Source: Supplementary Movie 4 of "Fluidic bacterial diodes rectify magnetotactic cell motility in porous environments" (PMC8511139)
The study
The authors use a magnetic field to direct swimming bacteria (Magnetococcus marinus MC-1) upstream against a controlled flow in microfluidic channels, and track how the cells move through spaces of different shape. They combine experiments with simulations.

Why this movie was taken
Most experiments use regular corrugated channels. Here the geometry is disordered and three-dimensional: transparent agarose hydrogel beads of mixed size (10-25 µm radius) randomly packed in a channel 75 µm high and 1000 µm wide. The large round outlines are beads; the bacteria are much smaller and swim in the pores between them. Flow is imposed and a uniform field (1.75 mT in the matching figure) directs cells against it; the directions are not marked in the frames. Methods give phase-contrast imaging at 30 frames/s or more, with no fluorescent marker. There is one panel. The movie's frame interval and scale bar length are not stated with it.

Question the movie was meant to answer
How do the bacteria move and distribute among the pores of a disordered bead packing when flow and magnetic guidance oppose each other?

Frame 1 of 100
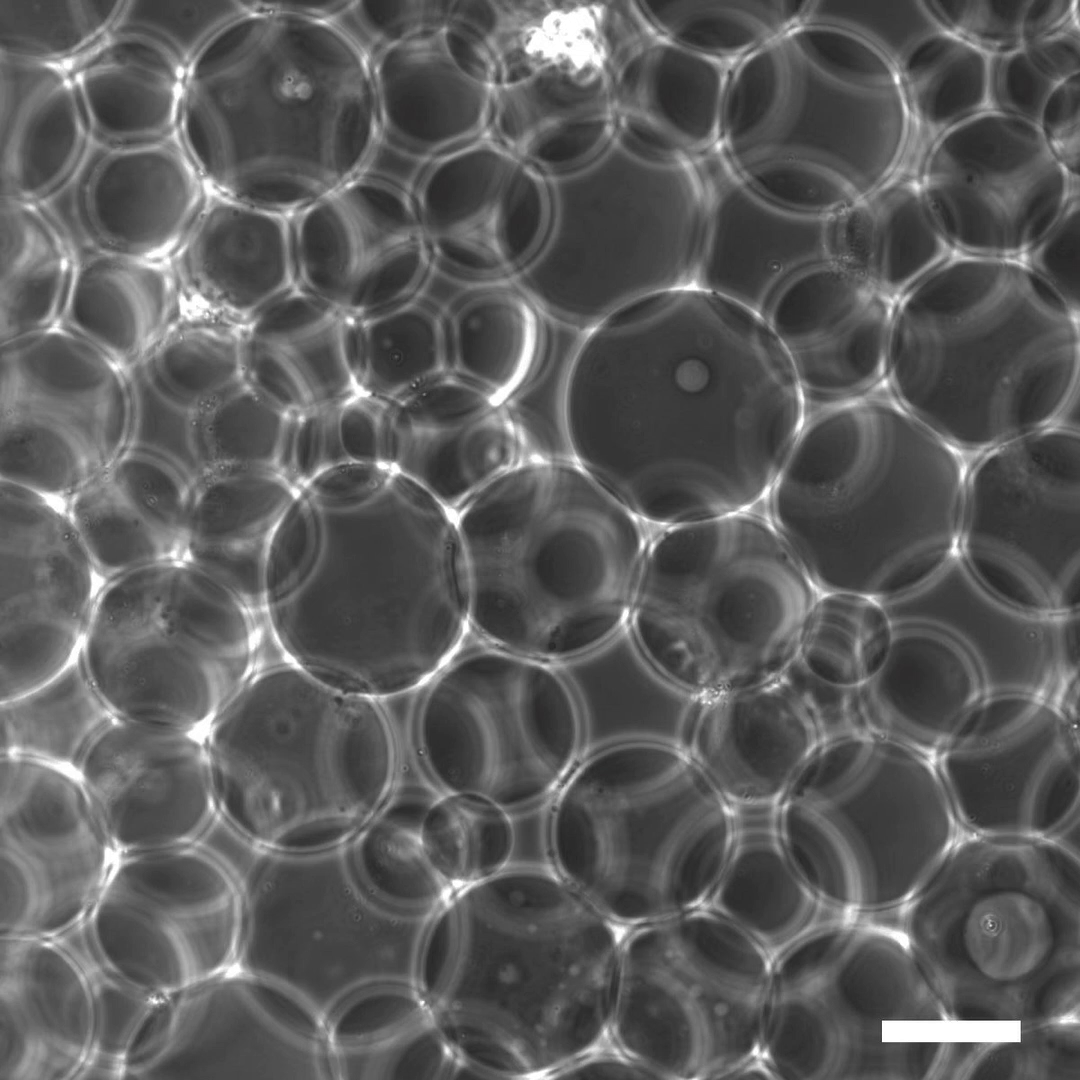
Magnetococcus marinus MC-1 is a roughly spherical bacterium, one to two micrometres across, known from other work to swim fast on two flagellar bundles set on one side of the cell (PMC7010408). Its chain of magnetite crystals acts as a compass needle: the field turns the cell but does not tow it, so the flagella must supply the thrust. Here that thrust is aimed upstream. Flow carries the cell back, and shear between the fast pore centre and the still fluid at a bead surface tends to rotate it off the field axis. Upstream progress should therefore vary from pore to pore, with narrow throats, where flow speeds up, probably the hardest to pass and sheltered pockets the easiest places to linger.

The beads form a tight, mixed-size packing stacked in depth, as their overlapping outlines show, leaving small junctions and curved gaps between neighbours. Tiny ringed or dark specks, the right size for cells, are scattered singly and gathered in granular rows along some bead margins, notably along one side of a small bead in the crowded region, while many other margins look bare. About five ringed specks also share a wide pore near the lower edge of the packing. The distribution thus already seems uneven. The large bright clumps are probably aggregates or debris. One still frame cannot separate swimming cells from stuck cells or particles, nor reveal the flow direction.

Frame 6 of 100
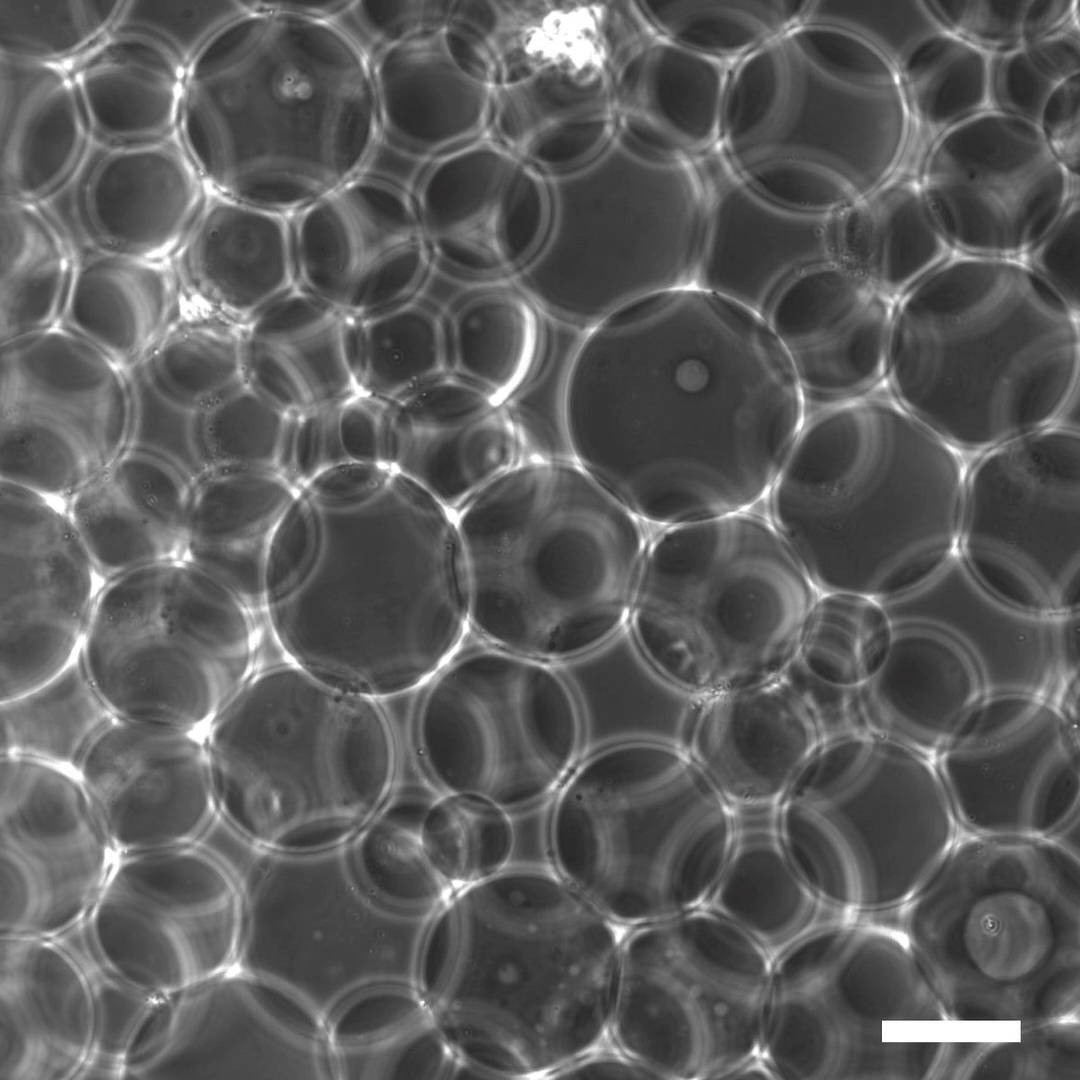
Many of the specks are now clearly mobile, so they are probably MC-1 cells, while the beads hold still and form a fixed set of pores. The motion is not spread over the packing: it is gathered in small pockets where beads meet. Beside the small bead in the crowded region, the cells that move lie in two groups, one at each end of the granular row, where that bead meets its neighbours. The few grains between them stay put and are probably attached. A further moving group works beside the nearby bright clump.

Cells shift by only about a cell radius per frame, so several can be followed. In the gap beside a similar row at the far side of the field, one cell curves along the lower edge of the gap toward the row. In the wide pore near the lower edge, about five cells move about one another, and some start outward from the group. Such curved paths suggest that thrust along the field and flow nearly balance in these pockets, with shear turning the cells. Net upstream or downstream progress remains unresolved.

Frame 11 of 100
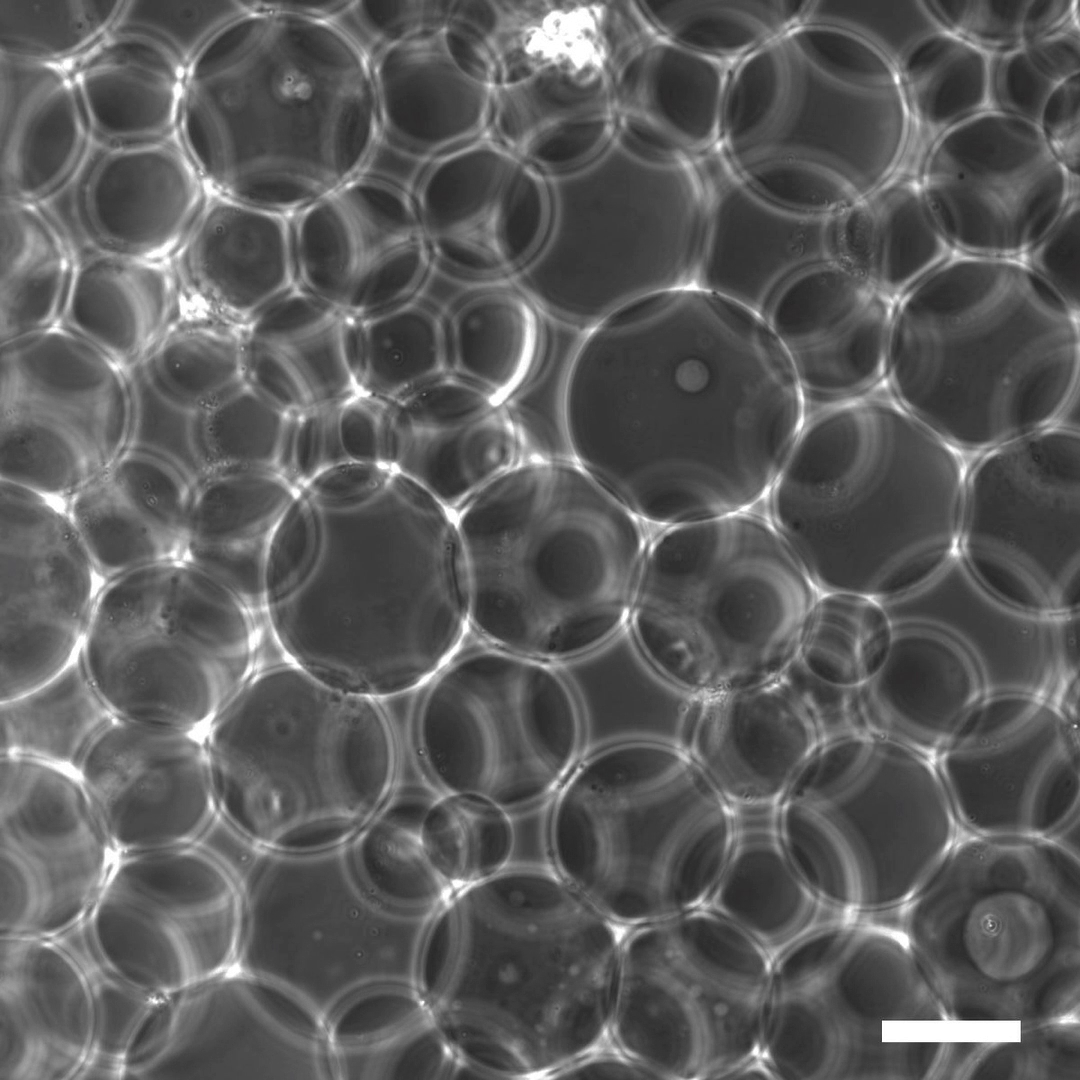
The MC-1 cells mostly stay within their pockets while moving continuously inside them, so retention here does not mean standing still. In the wide pore near the lower edge, about five cells are present at both ends of the interval; most mill around in one part of the pore while one swings away from them. In the gap beside the far-side row, the cell followed earlier reaches the group at the row while others edge out of it. Cells pushed outward and later reoriented toward the field would give such motion, because shear turns them where the flow is fast and the field turns them back where it is slow.

The two groups at the small bead keep rearranging without growing. A dark speck in a bead-overlap region ends only a cell diameter or two from where it was, but it steps by a few tenths of that distance every frame, so it is a moving cell confined to a small space and not an attached particle. A few cells do travel between pockets: one creeps along a bead margin away from its neighbours. Upstream progress remains unresolved.

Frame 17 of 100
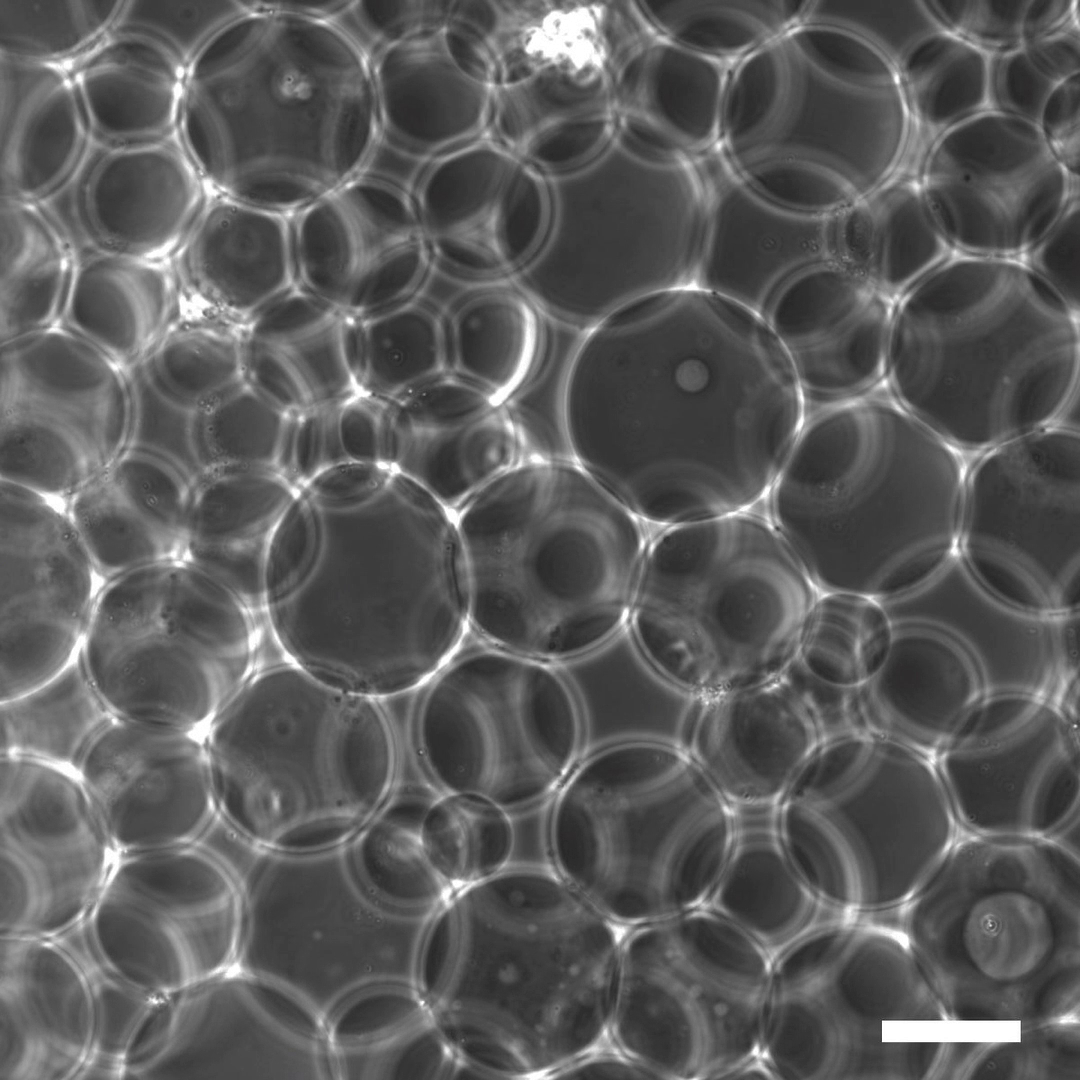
The pocketed MC-1 cells keep circulating, and the wide pore near the lower edge has not lost its cells: about five remain, with one now far from the rest at the outer end of its path. In the gap beside the far-side row, one cell has swung outward from the group while the others stay close to it. Cells changing between bright, dark and ringed are shifting in depth, so a fading speck here is not a departure.

The two groups at the small bead in the crowded region hold their places, and one cell starts to drift out of the upper-end group along the margin. The dark speck over the overlapping beads has moved about four cell diameters across its pocket, a clear displacement for a mobile cell.

A few cells move between pockets. One heads across the central gap toward a dense group at a bead junction, and another moves along a bead margin away from the small beads it started among. Both paths can be followed, but without a marked flow direction neither can be called upstream or downstream.

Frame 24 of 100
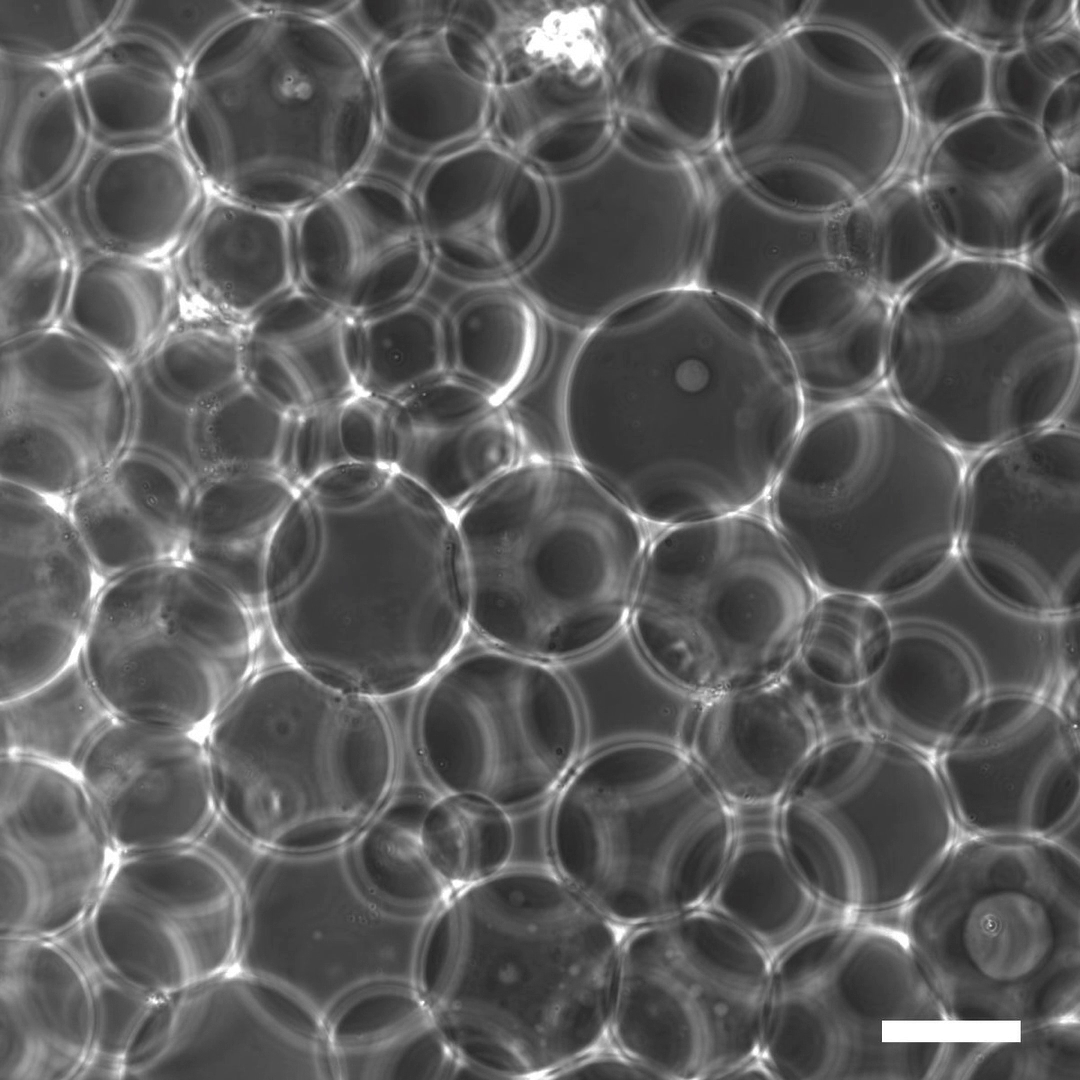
One MC-1 cell now changes pocket: it leaves the upper-end group beside the small bead in the crowded region, passes along the margin and joins the lower-end group. The two groups therefore exchange members, although neither visibly grows or empties. Cells slipping along the slow fluid at the bead surface from one crevice to the next would explain this.

In the gap beside the far-side row, a cell is still present and others continue to leave and rejoin the group, so this gap is part of the space the group circulates in and not a separate passage. In the wide pore near the lower edge, the outlying cell lingers at the far end of its path while the rest keep milling together.

The dark speck over the overlapping beads has moved another three cell diameters or so within the same pocket, which excludes firm attachment. Its direction has changed, so it is wandering or circling and not drifting steadily. Without a known flow direction, none of these moves can be called upstream or downstream.

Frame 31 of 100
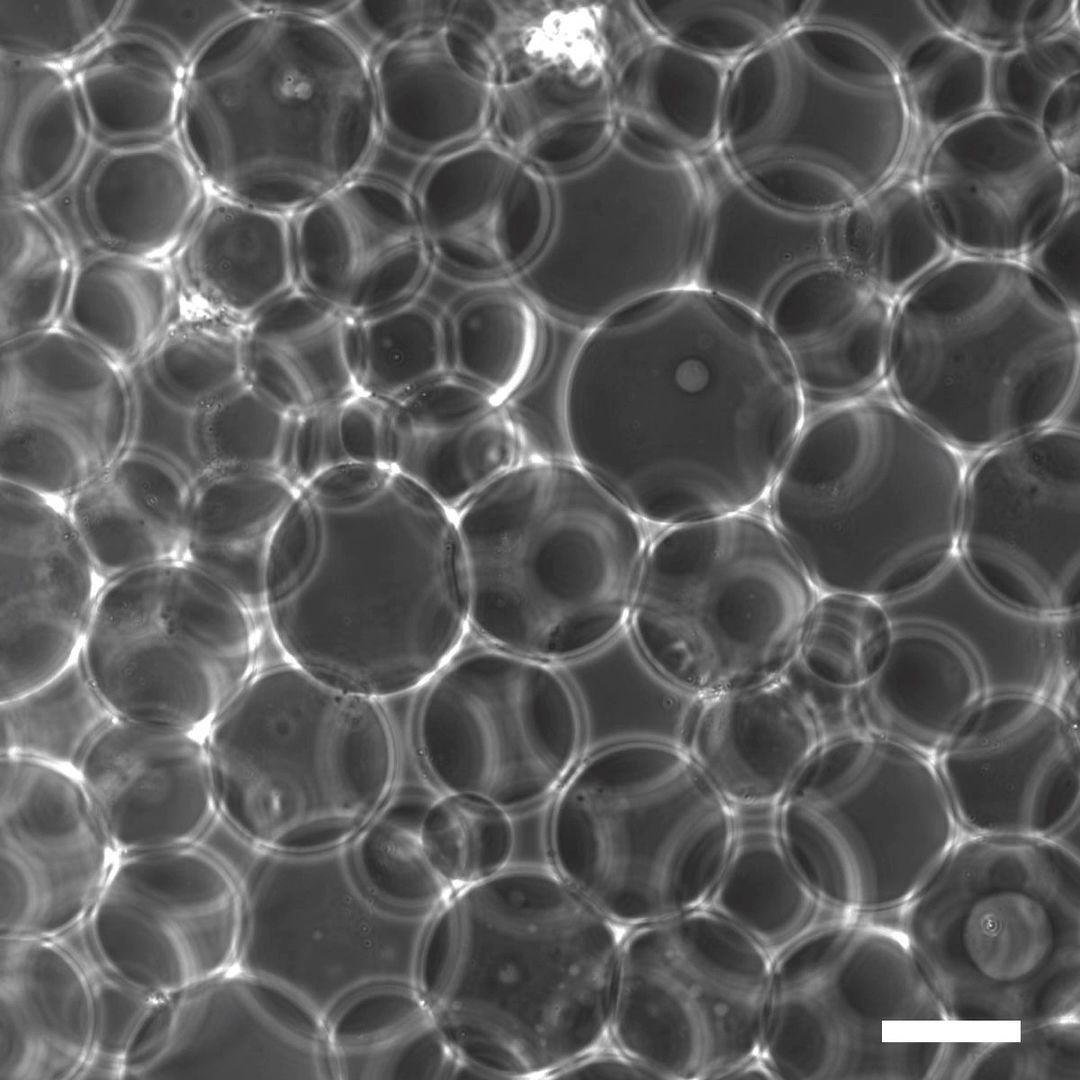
An MC-1 cell in the wide pore near the lower edge is returning: after lingering at the far end of its path it rejoins the group, closing a loop that took roughly twenty frames. A cell carried passively through the pore would not be expected to come back, so this return is the best evidence so far that thrust works against flow within single pores. In the gap beside the far-side row, one cell likewise moves back toward the group, while another sets off from the opposite edge of the gap.

The cell crossing the central gap has reached the dense group at the bead junction, so pockets also capture passing cells. In the crowded region, the two groups beside the small bead keep shuffling, and a single cell travels along the neighbouring bead edge.

The dark speck over the overlapping beads is still there and has moved back across its pocket by about three cell diameters. Whether the arriving cells came from upstream or downstream remains unresolved.

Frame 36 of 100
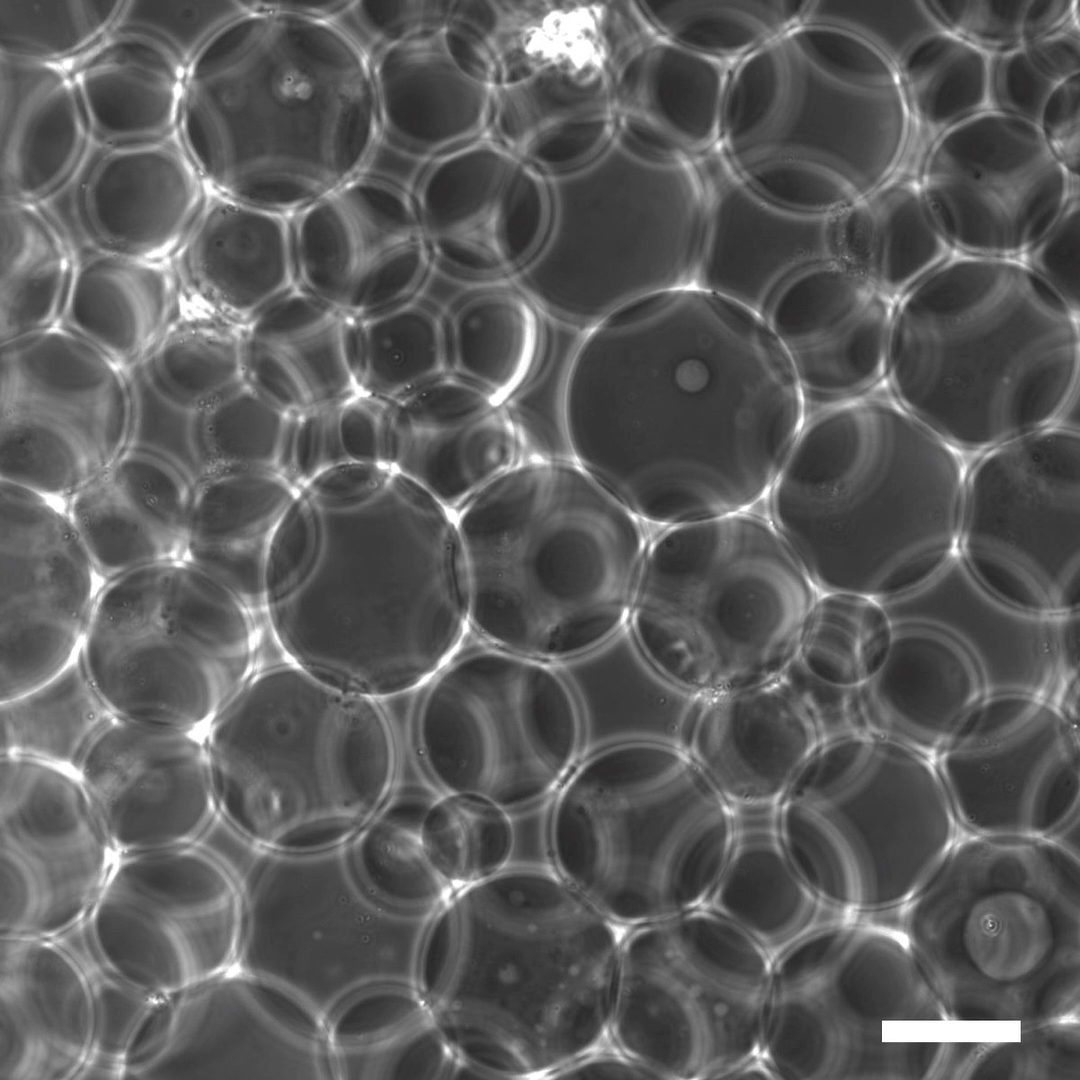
The MC-1 cells remain in their pockets, and circulation continues without visible net gain or loss. In the wide pore near the lower edge the returned cell has merged with the others, so four to six cells now crowd one part of the pore. In the gap beside the far-side row, cells are still present, faint or sharp according to depth.

One cell behaves differently: it leaves the far-side group along the upper edge of the gap and starts along the margin of the neighbouring bead. Trapping is therefore leaky, with single cells escaping while the group persists. A chance reorientation, or a slight shift into slower or faster fluid, could release a cell.

The two groups beside the small bead only reshuffle. Holding of this kind, with constant motion inside a fixed pocket, fits a balance of thrust, flow and shear better than adhesion. The escaping cell's direction relative to the flow remains unknown.

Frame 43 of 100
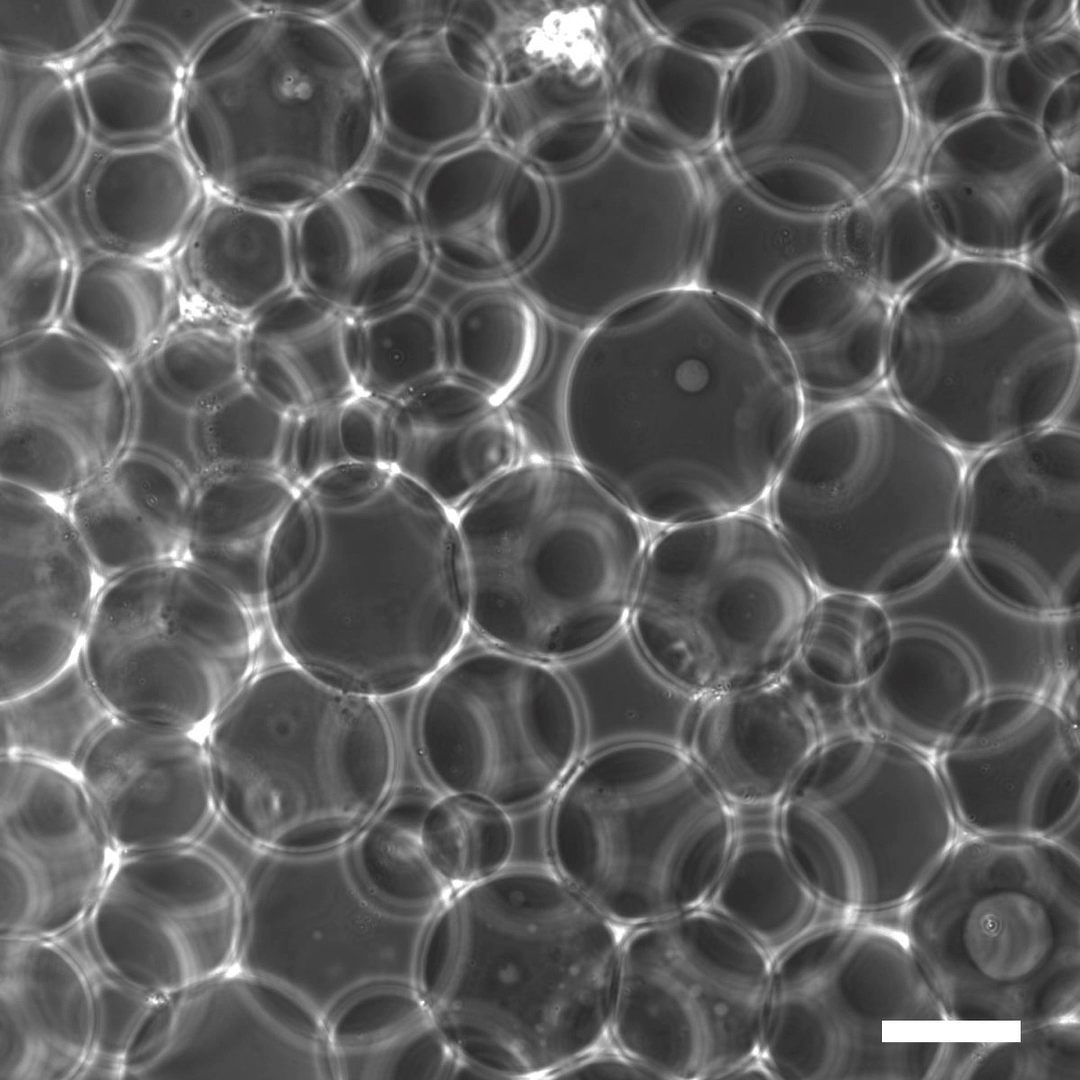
Two MC-1 cells are now travelling between pockets while most keep circulating inside theirs. The cell that left the far-side group has passed out of the gap and moves along the next bead's margin. Near the opposite edge of the field, another cell leaves its pocket and crosses toward the neighbouring one, in roughly the opposite direction. At least one of these two must be moving against the local mean direction of transport, or the local flow differs between pores, as expected in a disordered packing.

In the wide pore near the lower edge about four cells remain close together, and in the gap beside the far-side row a cell has swung out again. The groups beside the small bead hold their places.

Beside the largest bead, one cell is rounding the far end of an elongated loop next to a fixed dark speck, a simple case of a single trapped cell circulating. The dark speck over the overlapping beads has shifted a cell diameter or two inside its pocket.

